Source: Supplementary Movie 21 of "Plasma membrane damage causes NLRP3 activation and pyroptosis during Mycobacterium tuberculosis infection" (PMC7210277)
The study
The authors use live imaging of human THP-1 macrophages, infected with Mycobacterium tuberculosis or given other stimuli, to study membrane damage, inflammasome activation and cell death.

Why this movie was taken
To follow two damage reporters during treatment with silica crystals (100-200 µg/ml in the methods), with no bacteria. THP-1 cells express Gal3-mScarlet (magenta), a marker of ruptured phagosomes because galectin-3 binds glycoproteins normally confined inside them, and mNeonGreen-ALG-2 (green), a calcium-binding protein used as a reporter of plasma membrane damage. Four panels show the same field, left to right: Gal3 wide-field, Gal3 TIRF, ALG-2 wide-field, ALG-2 TIRF. Wide-field (WF) shows the cell interior; TIRF shows only about 100 nm next to the substrate, so the plasma membrane there. Silica has no colour channel. The printed clock runs from 0.0 to 9.2 min over 47 frames, about 12 s apart; whether 0.0 is the moment silica was added is unsure. Scale bar 10 µm.

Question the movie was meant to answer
During silica treatment, does the distribution of either reporter change, when, and is any change seen in wide-field, in TIRF or in both?

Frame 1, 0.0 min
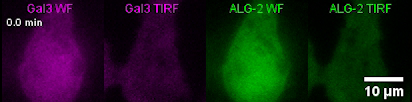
This THP-1 macrophage carries two soluble sensors that wait in the cytosol for different kinds of membrane failure. Galectin-3 binds β-galactoside sugars, which normally face the lumen of phagosomes and lysosomes or the outside of the cell, so it should gather into puncta only where a membrane opens enough to expose them. ALG-2 is a penta-EF-hand protein; in other cells, calcium entering through a plasma membrane wound makes it bind membranes and helps recruit ALIX and ESCRT-III for repair. Macrophages engulf silica crystals, which can rupture the phagolysosome from within and may also injure the plasma membrane, and the paired views can separate these sites.

At this moment neither sensor reports damage. Gal3 and ALG-2 both fill the cell body diffusely, brightest in wide-field where the cell is probably thickest, and neither forms puncta. In TIRF both are dim and nearly even across the adherent footprint, as expected for free protein in the thin layer of cytosol above the basal membrane. The small darker patches there, seen in the ALG-2 close-up, are probably organelles or places where the membrane lifts off the substrate. The crystals are invisible, so I cannot tell whether the cell has already met or engulfed any.

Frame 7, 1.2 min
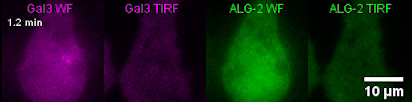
Galectin-3 has begun to collect on a damaged internal compartment, the first sign of membrane rupture in this cell. A faint focus appears in wide-field at about 0.4 to 0.6 min, off-centre toward one flank, and by 1.0 to 1.2 min it has become a small cluster of bright puncta while the rest of the cytosol stays diffuse. Gal3 in TIRF forms no matching puncta, so the binding lies deeper than the basal membrane. Because the pool is already in the cytosol, exposed glycans can capture it within seconds, and the gradual brightening probably reflects more sites opening or more lumen becoming accessible.

ALG-2 forms no puncta and stays even in TIRF. In wide-field it rises slowly, by about 10%, at the Gal3 cluster and in a darker band beside it, while the rest of the cell holds steady. Gal3 brightens modestly in that band too, so cytosol is probably moving into a space that had held little of either protein, rather than ALG-2 binding membrane. A rounder dark area at the flank, perhaps a vacuole or a crystal-filled phagosome, was already there at the start. Silica rupturing a phagolysosome is the likely cause of the Gal3 signal, though the crystal itself is unseen.

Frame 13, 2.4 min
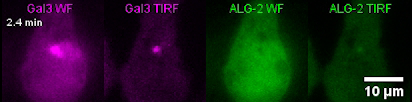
A second, much stronger rupture has opened, this time close to the substrate. Gal3 appears abruptly at about 2.0 min at a site separate from the first cluster, toward the narrower part of the cell, in wide-field and TIRF together. Over the next 24 s the wide-field focus brightens and spreads toward the old cluster, while the TIRF spot stays compact, so the damaged structure probably extends upward from the basal membrane. The first puncta wane and are no longer distinct by 2.2 min; those compartments may have moved out of focus or merged into the new site.

A faint ALG-2 spot now coincides with Gal3 in TIRF, hinted at from 2.0 min and clearer at 2.4, with no distinct wide-field counterpart. If it persists, local calcium may be recruiting ALG-2 to a plasma membrane wound. A leaking phagosome lying against that membrane could explain it equally well, since ALG-2 also responds to damaged lysosomes in other cells.

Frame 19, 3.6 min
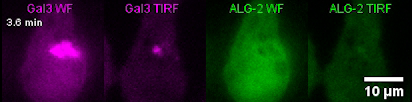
The damage to the phagosomal system keeps widening inside the cell. Gal3 in wide-field extends from the 2.0 min site toward the nearer flank, filling a zone about 7 to 8 µm long by 3.4 to 3.6 min. A faint Gal3 haze already outlined much of this zone at 2.4 min, and it brightens in place. Gal3 is therefore probably binding progressively through one large, crystal-distorted phagosome or a packed group failing in turn. The display saturates, so I cannot tell whether binding has levelled off.

Gal3 in TIRF stays a compact spot, brightest near 2.6 to 3.0 min and then dimmer, so most of the newly labelled membrane lies above the basal layer. From about 3.0 min a second, faint Gal3 point shows near the flank margin. Dark ALG-2 voids sharpen within the wide-field zone; crystals may occupy that space, while Gal3 concentrates by binding exposed glycans.

The faint ALG-2 TIRF spot stays on the Gal3 spot, holds nearly constant through 3.4 min, and has lost about a quarter of its contrast by 3.6 min. Such a weak response, waning together with basal Gal3, offers little support for a growing plasma membrane wound; local calcium leaking from a basal phagosome would explain it as well.

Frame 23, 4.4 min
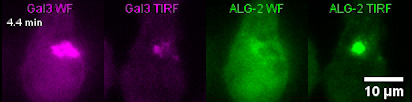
The cell has now mounted a strong ALG-2 response at its basal surface, probably to a new plasma membrane wound. At 4.0 min ALG-2 in TIRF shows at most a faint patch. By 4.2 min it has formed a bright focus about 2 µm across, which widens to about 3 µm by 4.4 min, with small satellite puncta and a weak second spot toward the flank. The diffuse ALG-2 across the basal surface dims by about a tenth at the same time, while Gal3 there does not, as expected if ALG-2 is being drawn onto membrane. A sudden opening admitting extracellular calcium would explain this speed. Wide-field shows only a modest patch beside the dark voids, placing the response mainly near the substrate.

The focus overlaps the Gal3-marked basal site, its centre only about 0.6 µm away. The flank ALG-2 spot also lies on a faint Gal3 point that was there before it. Gal3 in TIRF spreads flankward mainly from 4.2 min, as ALG-2 jumps, while its wide-field mass barely changes. Both ALG-2 sites thus arise where ruptured compartments touch the basal membrane. A crystal or ruptured phagosome pressing on the membrane could link the injuries, though calcium released from a basal phagosome remains possible.

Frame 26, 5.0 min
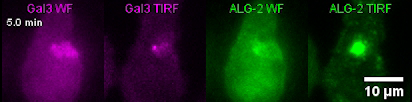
The calcium signal appears to have spread from the wound through the whole cell. The ALG-2 focus in TIRF stays bright and widens only slightly. The diffuse basal ALG-2 reaches its lowest level at 4.6 min, and by 4.8 to 5.0 min ALG-2 gathers into many small puncta across the basal surface, especially toward the margins. Such scattered recruitment fits a global calcium rise better than many separate punctures; in an M. tuberculosis-infected cell from the same study, ALG-2 recruitment comes with a cell-wide rise in a calcium dye. The puncta need not be plasma membrane, since calcium-bound ALG-2 also goes to lysosomes and ER exit sites (PMC10907313). The soluble reporters remain in the cell body, so the cell has not lysed.

Meanwhile, Gal3 is leaving the damaged compartment. Its wide-field mass dims within the same outline, most sharply between 4.8 and 5.0 min, as ALG-2 fills the former dark voids there. The cytosolic Gal3 background does not fall with it, which argues against simple bleaching. Gal3 in TIRF instead brightens and is broadest at 4.8 to 5.0 min, so part of the Gal3-marked material may be settling toward the basal membrane while the rest disperses. Lumenal glycoproteins may be escaping into the cytosol, or outside if the phagosome connects with the wound.

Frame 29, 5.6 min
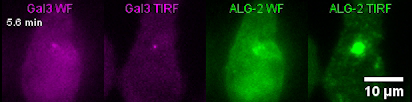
The damaged compartment has lost nearly all its concentrated Gal3, while the basal membrane response continues. The wide-field Gal3 mass fades most steeply between 5.0 and 5.2 min. By 5.6 min its zone is only slightly brighter than the surrounding cytosol, leaving one small focus that matches the persistent TIRF spot. ALG-2 still fills the same zone in wide-field, so a focus shift now looks unlikely. Diffuse Gal3 near the basal surface rises by about 15% over the same half minute. Gal3 released with soluble lumenal glycoproteins has therefore probably returned, at least in part, to the cytosol. Diffuse ALG-2 rises there too, so closer contact with the substrate may contribute, and some escape through the wound remains possible. The remnant may be held on membrane glycans.

That remnant lies within about 0.5 µm of the centre of the ALG-2 TIRF focus, strengthening the link between phagosomal and plasma membrane damage without proving that they share an opening. At the flank, Gal3 and ALG-2 briefly brighten together along about 2 µm of the cell margin at 5.2 min; Gal3 then fades while ALG-2 stays. The ALG-2 focus remains bright and roughly the same size, the scattered puncta become more numerous, and the cell body is slightly narrower than before the wound, perhaps a calcium-driven contraction. The cell still retains both soluble reporters, so there is no gross lysis.

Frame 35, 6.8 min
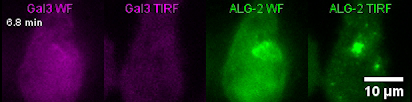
The cell's ALG-2 response is shifting from the basal surface to the damaged internal compartment. In TIRF the main ALG-2 focus shrinks from about 3.5 to under 3 µm and becomes irregular, mostly between 5.6 and 6.2 min, and the scattered puncta thin out after about 6.0 min. Falling calcium and partial resealing of the wound would fit, but the focus remains saturated, so it gives no sign that the response is over. The flank spot compacts and brightens until about 6.4 min, after Gal3 has gone from that margin, perhaps a second, smaller injury.

In wide-field, ALG-2 instead builds up across the former Gal3 zone, brightest along its edges by 6.4 to 6.8 min. ALG-2 is probably binding the phagosomal membrane, perhaps to recruit ESCRT as it does on damaged lysosomes in other cells.

Gal3 loses its TIRF spot between 5.6 and 6.0 min. In wide-field it keeps a small focus and line along that compartment's edge until about 6.4 min, which then fades to a faint trace by 6.8 min. My idea of a stable glycan-bound remnant at the basal site therefore does not hold.

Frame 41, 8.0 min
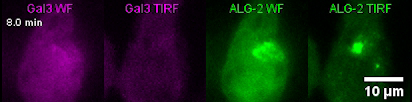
The cell's ALG-2 response is now concentrated on the damaged internal compartment. In wide-field ALG-2 keeps building there until about 7.4 to 7.6 min, when its contrast over the rest of the cytosol is nearly twice that at 6.8 min, and then holds steady. It spreads over most of the former Gal3 zone, about 7 µm long, and is brightest along the edge facing the narrower part of the cell with a dimmer interior, as expected for protein bound to a limiting membrane. One end overlies the basal focus, but the rest has no strong TIRF counterpart and so lies deeper.

In TIRF the main focus stays bright at just under 3 µm, with little further shrinkage. The scattered basal puncta dim and drop only slightly in number, and the flank spot fluctuates and dims somewhat. Bulk calcium is therefore probably falling slowly while calcium stays high at the main site, or ALG-2 and its partners remain bound there; neither is proof of resealing.

Gal3 forms no lasting new puncta in either view. Its wide-field edge line is already faint at 6.8 min and stays at about that level, apart from a brief brightening at 7.6 min. The frames therefore show no sustained new rupture, although Gal3 would miss damage to membranes that have already lost their glycans. Both sensors remain inside the cell.

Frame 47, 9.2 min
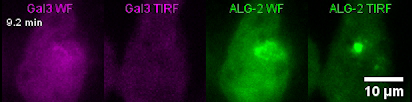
The cell is closing down its smaller surface response while the main damage site persists. In TIRF the flank ALG-2 spot stays sharp until 8.6 min, then within about 12 to 24 s loosens into a faint patch. The other basal puncta are almost gone, and the main focus rounds up from about 2.7 to 2.4 µm but stays bright. Resealing at the flank and a narrowing calcium source at the main site would fit, though ALG-2 leaving membrane is not direct proof of repair.

In wide-field, ALG-2 still coats the internal compartment at an undiminished level, with its interior a little dimmer and its brightest edge over the basal focus. Gal3 along that edge flickers brighter at 8.8 min and is back to its earlier faint level by 9.2 min, with no TIRF counterpart. A few glycans may still be exposed there, but so brief a change is no evidence of fresh rupture. The cell body, slightly narrowed after the wound, has regained its starting width. Both sensors remain in the cytosol, so the cell ends the movie wounded but without gross lysis.

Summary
This macrophage carries two cytosolic sensors: Gal3 binds lumenal glycans exposed by membrane rupture, and ALG-2 binds membranes where calcium rises. Both are diffuse at 0.0 min. Gal3 marks a small internal cluster from about 0.4 to 1.2 min, then a stronger rupture at 2.0 min reaching the basal surface. Labelling spreads through a zone 7 to 8 µm long by 3.6 min, probably a crystal-laden phagosome or group of phagosomes. At 4.2 min ALG-2 jumps to a basal focus about 0.6 µm from the Gal3 site, probably a plasma membrane wound, and then to a smaller flank spot that Gal3 had already marked. By 5.0 min it also forms scattered basal puncta, suggesting a cell-wide calcium rise. Gal3 leaves the compartment, mostly between 4.8 and 5.6 min, while ALG-2 enters that zone and later coats it, reaching a plateau near 7.4 min. From about 5.6 min the basal response contracts, but its main focus persists to 9.2 min. The cell retains both sensors, so it is wounded without gross lysis.

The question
Both reporters redistribute. Gal3 changes first: wide-field only from about 0.4 min, then wide-field and TIRF from 2.0 min. Its basal signal is broadest at 4.8 to 5.0 min and gone by 6.0 min; its wide-field mass is nearly gone by 5.6 min, leaving an edge trace that is faint from 6.8 min to the end. ALG-2 shows a faint TIRF spot on the Gal3 spot from 2.0 min, weakening after 3.4 min, then a strong one at 4.2 min with a weaker wide-field patch; its wide-field band strengthens mostly after 6.2 min. The frames at 0.0, 2.4, 5.0, 6.8 and 9.2 min show this sequence. Distribution and timing within the movie are answered clearly. Cause is answered only partly: this is one cell, with unseen silica, uncertain addition time and no untreated control.

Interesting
First, Gal3 disperses within about 1.5 min of the strong ALG-2 response, while the compartment remains coated by ALG-2. Diffuse Gal3 near the basal surface rises meanwhile, so some probably returns to the cytosol with released glycoproteins; some may also escape through the surface wound. Loss of the signal is clear; the route is a guess. Labelled lumenal cargo and an extracellular dye could test it.

Second, ALG-2 coats the internal compartment well after Gal3 first marks it. Calcium entering at the surface may enable this delayed recruitment, perhaps for ESCRT repair. I am fairly confident of the order, less of the cause. Image a calcium sensor and CHMP4B, with and without extracellular calcium.

Third, both lasting ALG-2 sites at the basal surface arise where Gal3 was already present, yet the flank spot fades while the main focus persists. A ruptured phagosome touching the membrane may cause each wound, and a crystal may hold one open; or ALG-2 may simply unbind as bulk calcium falls. The coincidence and the fading are clear, their meaning uncertain. Reflection imaging of crystals with timed impermeant-dye pulses could distinguish these.

